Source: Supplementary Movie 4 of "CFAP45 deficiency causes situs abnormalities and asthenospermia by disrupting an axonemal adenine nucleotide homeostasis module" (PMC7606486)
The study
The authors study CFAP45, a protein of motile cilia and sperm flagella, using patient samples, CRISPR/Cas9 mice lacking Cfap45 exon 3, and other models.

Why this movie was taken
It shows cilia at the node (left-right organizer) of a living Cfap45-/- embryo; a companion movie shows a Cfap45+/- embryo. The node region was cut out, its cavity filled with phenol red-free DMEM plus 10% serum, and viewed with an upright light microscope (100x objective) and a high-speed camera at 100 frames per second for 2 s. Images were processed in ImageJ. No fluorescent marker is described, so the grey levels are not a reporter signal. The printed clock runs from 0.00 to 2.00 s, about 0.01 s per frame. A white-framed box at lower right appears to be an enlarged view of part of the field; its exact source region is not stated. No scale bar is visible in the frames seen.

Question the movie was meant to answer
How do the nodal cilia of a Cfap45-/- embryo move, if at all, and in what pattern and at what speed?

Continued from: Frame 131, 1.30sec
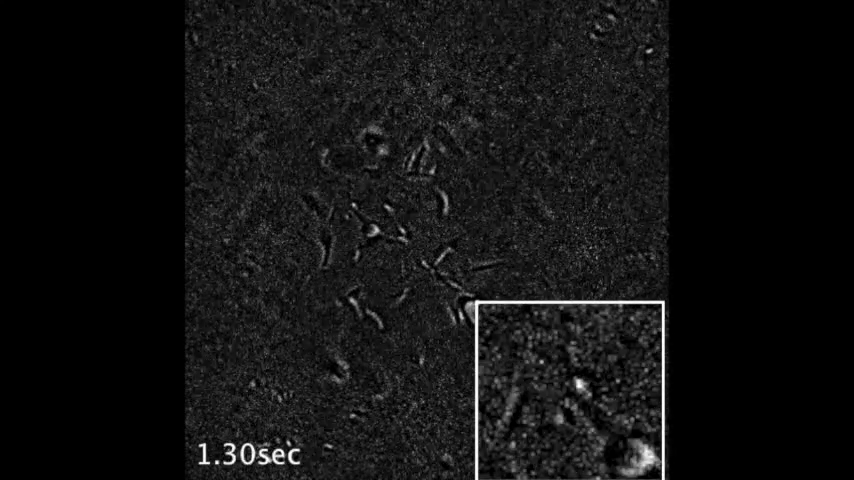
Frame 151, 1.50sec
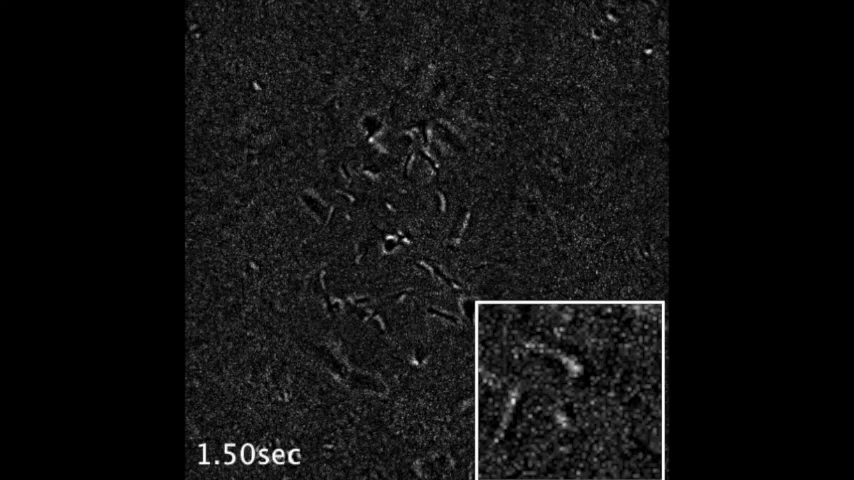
The tracked cilium without CFAP45 passes through the steep side of its cone and starts a fourth turn. The dark streak beside its spot, probably its own out-of-focus shaft, lingers until about 1.36 s, then swings some 130° clockwise as displayed to 1.41 s, and the bright rod appears along its heading. This is near 7 turns per second, close to a normal pace if taken at face value, though the steep view exaggerates it. The rod then holds that heading from 1.41 to 1.50 s while it lengthens and curves. Leans at about 0.48, 0.94 and 1.41 s keep the rate near 2.1 turns per second, so the lost time lies on the low side and in such holds, not in the steep passage. Drag near the cell surface acting on weak or slow dyneins would explain this.

A lower cilium beside the enlarged area pivots about 50° clockwise between 1.40 and 1.50 s, also slowly, while one at the lower left of the cluster extends from a spot. A long curved cilium lower in the cluster, which turned earlier, has kept one heading since about 1.2 s, so activity can also stall. The rod beside the tracked cilium stays still. The rounded body leaves the edge of the enlarged area again, as in its earlier excursions, and so says nothing about directed flow.

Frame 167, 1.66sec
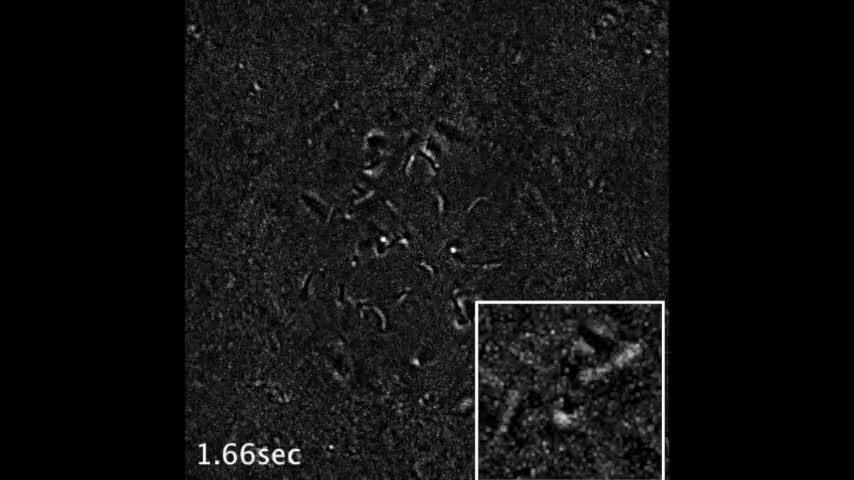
The tracked cilium without CFAP45 sweeps through its fourth turn, again slowly and unevenly. Its free end swings about 120° clockwise as displayed in 0.16 s, roughly 2 turns per second on average. About 110° of that is done by 1.61 s, after which it crawls through only 10 to 15°, at nearly the heading where it also slowed near 0.2 s. During the fast stretch the shaft bows toward its direction of travel with the tip trailing, then straightens as it slows, supporting basal drive by dyneins against distal drag. A dark streak appears beside the long rod by 1.66 s; it is the neighbour's shaft, not its own.

The curved cilium at the left edge of the cluster belongs to another cell and turns much more slowly, through only about 35° in the same interval, though also clockwise. The long curved cilium lower in the cluster still holds its heading.

Beside the enlarged area, another cilium also pivots clockwise. Right of centre, a long rod shortens to a bright spot by about 1.61 s, probably rising. Speed and phase thus vary between cells.

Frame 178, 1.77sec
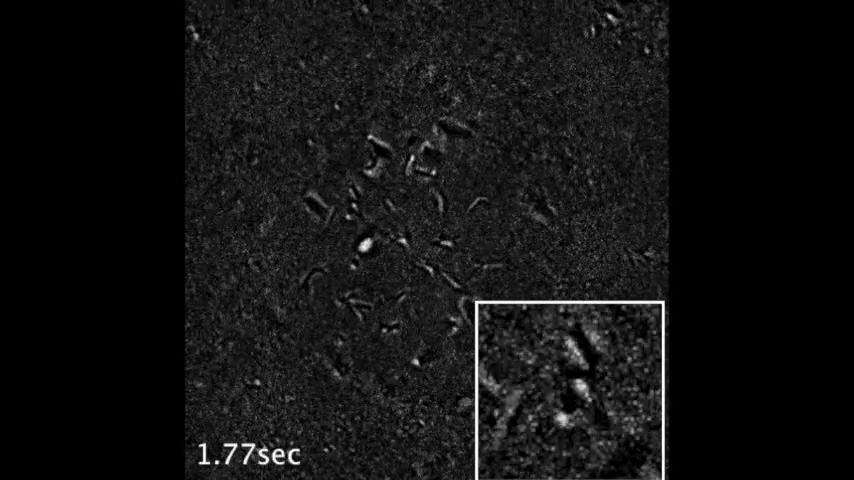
The tracked cilium without CFAP45 completes the low part of its fourth turn and lifts again, so its cycle stays regular. After the crawl near 1.66 s it speeds up, swinging about 60° clockwise as displayed by 1.73 s (roughly 2 to 2.5 turns per second). It then shortens sharply by 1.75 s and is a compact spot at 1.77 s, with a dark streak continuing beyond it, probably its rising, out-of-focus tip. Lifts near 0.34, 0.82, 1.28 and 1.75 s are almost evenly spaced, about 2.1 per second. Speed thus varies within each turn while the period hardly does, which favours an ordered but slow dynein sequence over random stalling in this cilium.

The dark streak above it persists and steepens as the rod lifts, as expected for the neighbour's shaft.

Lower in the cluster, the long curved cilium that had held one heading for almost half a second moves again, pivoting about 90° clockwise between 1.68 and 1.77 s and shortening as it goes. Its dyneins were therefore delayed, not lost. A bright, nearly end-on cilium shifts sideways. The rod beside the tracked cilium and two others right of centre barely move, so activity remains uneven.

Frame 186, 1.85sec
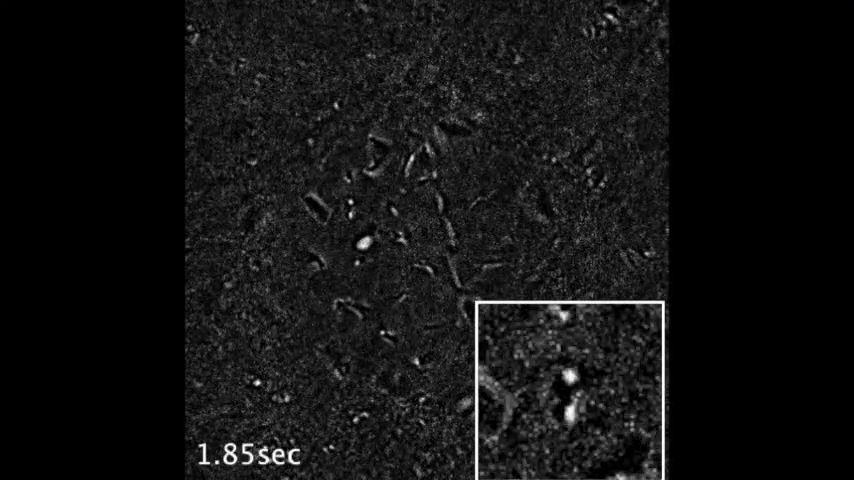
The tracked cilium without CFAP45 goes on turning through the steep side of its cone, so rotation continues even when the cilium looks like a spot. The dark streak beside it, probably its out-of-focus shaft, barely advances until 1.83 s, then moves past the spot below, about 40° clockwise as displayed over the interval or a little over 1 turn per second. No new lean has begun, as expected from the earlier rhythm.

The lower spot is distorted to a crescent at 1.84 s as the shaft crosses it, but at 1.85 s it is elongated and displaced. It made the same shift near 0.65 s, when no shaft was near, and shifted back near 1.05 s, so the two shifts lie about 1.2 s apart. A separate, very slow cilium is the likelier reading, with the passing shaft adding a brief distortion. The neighbouring rod above shortens to a spot, probably rising.

Right of centre, one cilium leans out and pivots about 45° clockwise in 0.03 s, briefly near 4 turns per second, while the longer rod below turns only about 25° in 0.08 s. Dynein output thus still differs between cells, and several rods remain still.

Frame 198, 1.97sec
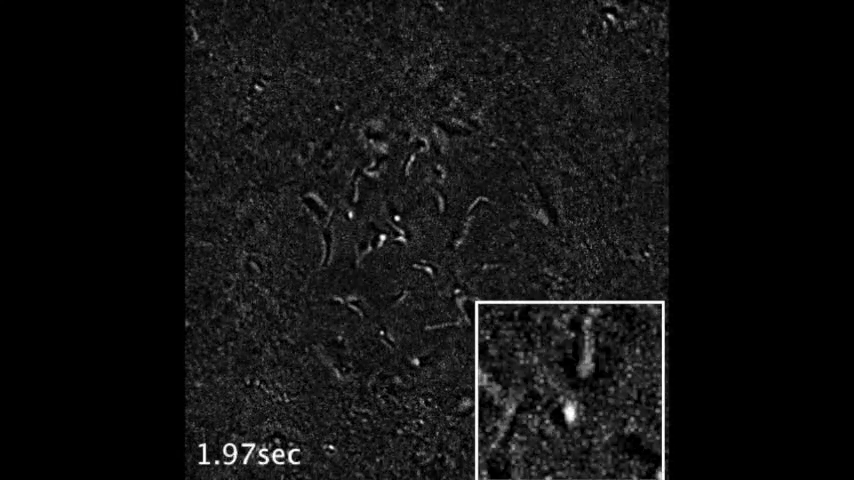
The tracked cilium without CFAP45 starts a fifth turn, so four full cycles have taken about 1.86 s, or roughly 2.1 turns per second, with no sign of running down. Its dark, out-of-focus shaft swings about 100° clockwise as displayed between 1.85 and 1.90 s, again the fast-looking part of the cycle, near 5 turns per second. A bright rod then emerges on that heading, lengthens and sweeps about 50 to 60° clockwise by 1.97 s. Lengthening and sweeping now overlap, so the lean need not precede the sweep as it did in the second and fourth turns. The lower spot keeps its new position and brightness long after the shaft has passed, which supports a slow cilium that has changed tilt.

Nearby, a bright end-on cilium leans into a rod. Right of centre, one rod pivots about 45° clockwise by 1.89 s and then slows, while the one below collapses to a spot after a counterclockwise swing, as it has done about every 0.43 s before swinging back, so its path may be a strongly tilted cone or a back-and-forth beat. Others remain nearly still. Dyneins thus still sustain regular but slow rotation in some cells, which would probably weaken flow, though flow was not measured here.

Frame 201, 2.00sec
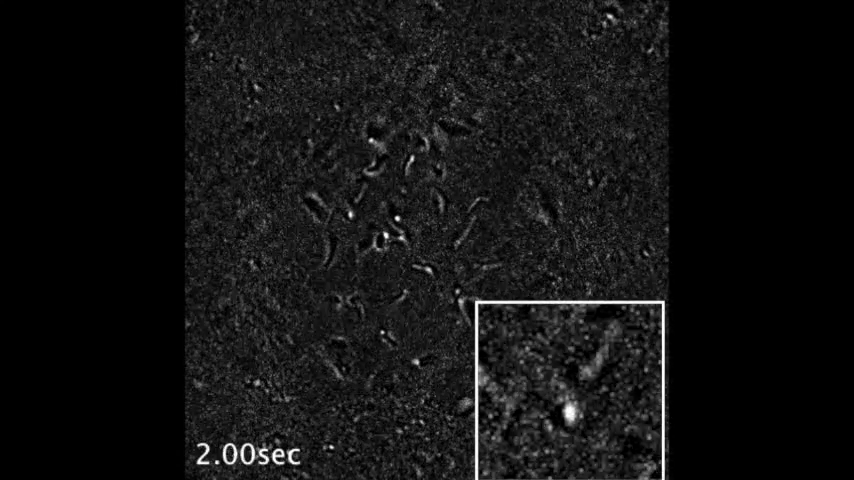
The tracked cilium without CFAP45 enters the fast part of its fifth low sweep, and its base clearly leads. From 1.97 to 1.99 s the basal part of the shaft turns clockwise as displayed while the distal part hardly follows, bowing the rod toward its direction of travel; by 2.00 s the tip has caught up and the shaft is straighter. It turns about 35° in 0.03 s, briefly near 3 turns per second, although the whole-cycle rate remains about 2.1. This order again favours dynein-driven bending near the base against distal drag.

Several neighbours barely change, which says little over 0.03 s. Across two seconds, some mutant cilia keep a regular, tilted rotation well below the usual ten turns per second, mostly but not always clockwise, and others stall, swing slowly or stay still. Dynein sequencing therefore probably survives without CFAP45 but runs slowly and, in some cells, unreliably, while the reason for weak or still neighbours remains unresolved.

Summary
Node cells each typically carry one motile cilium, in which dyneins slide the doublet microtubules. In normal nodes the cilium whirls around a posteriorly tilted cone, and this drives the leftward flow that sets left-sided gene expression. CFAP45 sits inside the doublets; its algal homologue helps stabilise them (PMC6408466). Here, cells without it still build cilia, and some keep rotating for the whole 2 s.

The tracked cilium leans over from about 0.03 s, sweeps clockwise as displayed along the low side of its cone, and rises by 0.34 s. It leans again near 0.48, 0.94, 1.41 and 1.89 s and lifts near 0.82, 1.28 and 1.75 s. Between lift and lean it does not pause: its shaft, out of focus, swings through the steep side, the last 100 to 130° in only 0.05 to 0.07 s. Four cycles take about 1.86 s, with no rundown. The shaft bows with the tip trailing during faster low sweeps (0.65, 1.06 to 1.10 and 1.97 to 1.99 s), so dyneins probably bend it from near the base against distal drag.

Other cilia turn at their own phases. The neighbour above the tracked one turns clockwise about 2 to 3 times per second, one at the left edge about 1.5. One lower in the cluster takes 0.64 s for one turn and about 0.96 s for the next, holding one heading for nearly half a second. Several barely move.

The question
The movie answers this largely for pattern, partly for speed. Several Cfap45-/- nodal cilia move, by tilted rotation, mostly clockwise as displayed. One right of the cluster's centre turns counterclockwise once in about 0.45 s, then reverses near 0.55 s and turns clockwise at about 2.4 turns per second; another swings back and forth about 2.3 times per second. The tracked cilium makes about 2.1 turns per second, and the other cilia that could be timed 1 to 3, against roughly ten usually reported for mouse nodes (PMC6124027). In the companion Cfap45+/- movie the enlarged cilium turns clockwise about 6.5 times per second with little variation, roughly three times faster, although some control cilia look slower.

This is one embryo of each genotype, the motile fraction was not counted, temperature is not stated and flow was not measured, so blaming the mutation remains provisional.

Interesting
First, the tracked cilium is slow mainly on the low side of its cone. The steep passage looks like 5 to 7 turns per second, then the shaft often holds just after leaning over and again partway through the low sweep. Weak dyneins stalling against drag near the cell surface would fit, as would delayed hand-over between doublets. The timing is fairly certain; the contrast is partly projection, since a steep shaft seems to turn faster than it does. Tracing the tip in three dimensions, and reactivating demembranated mutant axonemes at set nucleotide levels, would help separate these.

Second, the base leads and the tip trails. This could reflect drag alone, or a more flexible shaft without CFAP45. I am moderately sure of the bend and unsure of its cause. Bending could be compared with controls at matched speeds and in media of different viscosity.

Third, one cilium reverses and another stalls and restarts, beside nearly still ones. Direction and sequence may be less secure without CFAP45, but healthy cilia may also do this occasionally. The reversal is fairly clear, because the shaft can be followed around its base; its cause is not. The still cilia could be failed mutant motile cilia, normally immotile ones, or cilia turning unseen. Longer recordings of many mutant and heterozygous cilia, followed by staining the same cilia for dyneins, would test this.

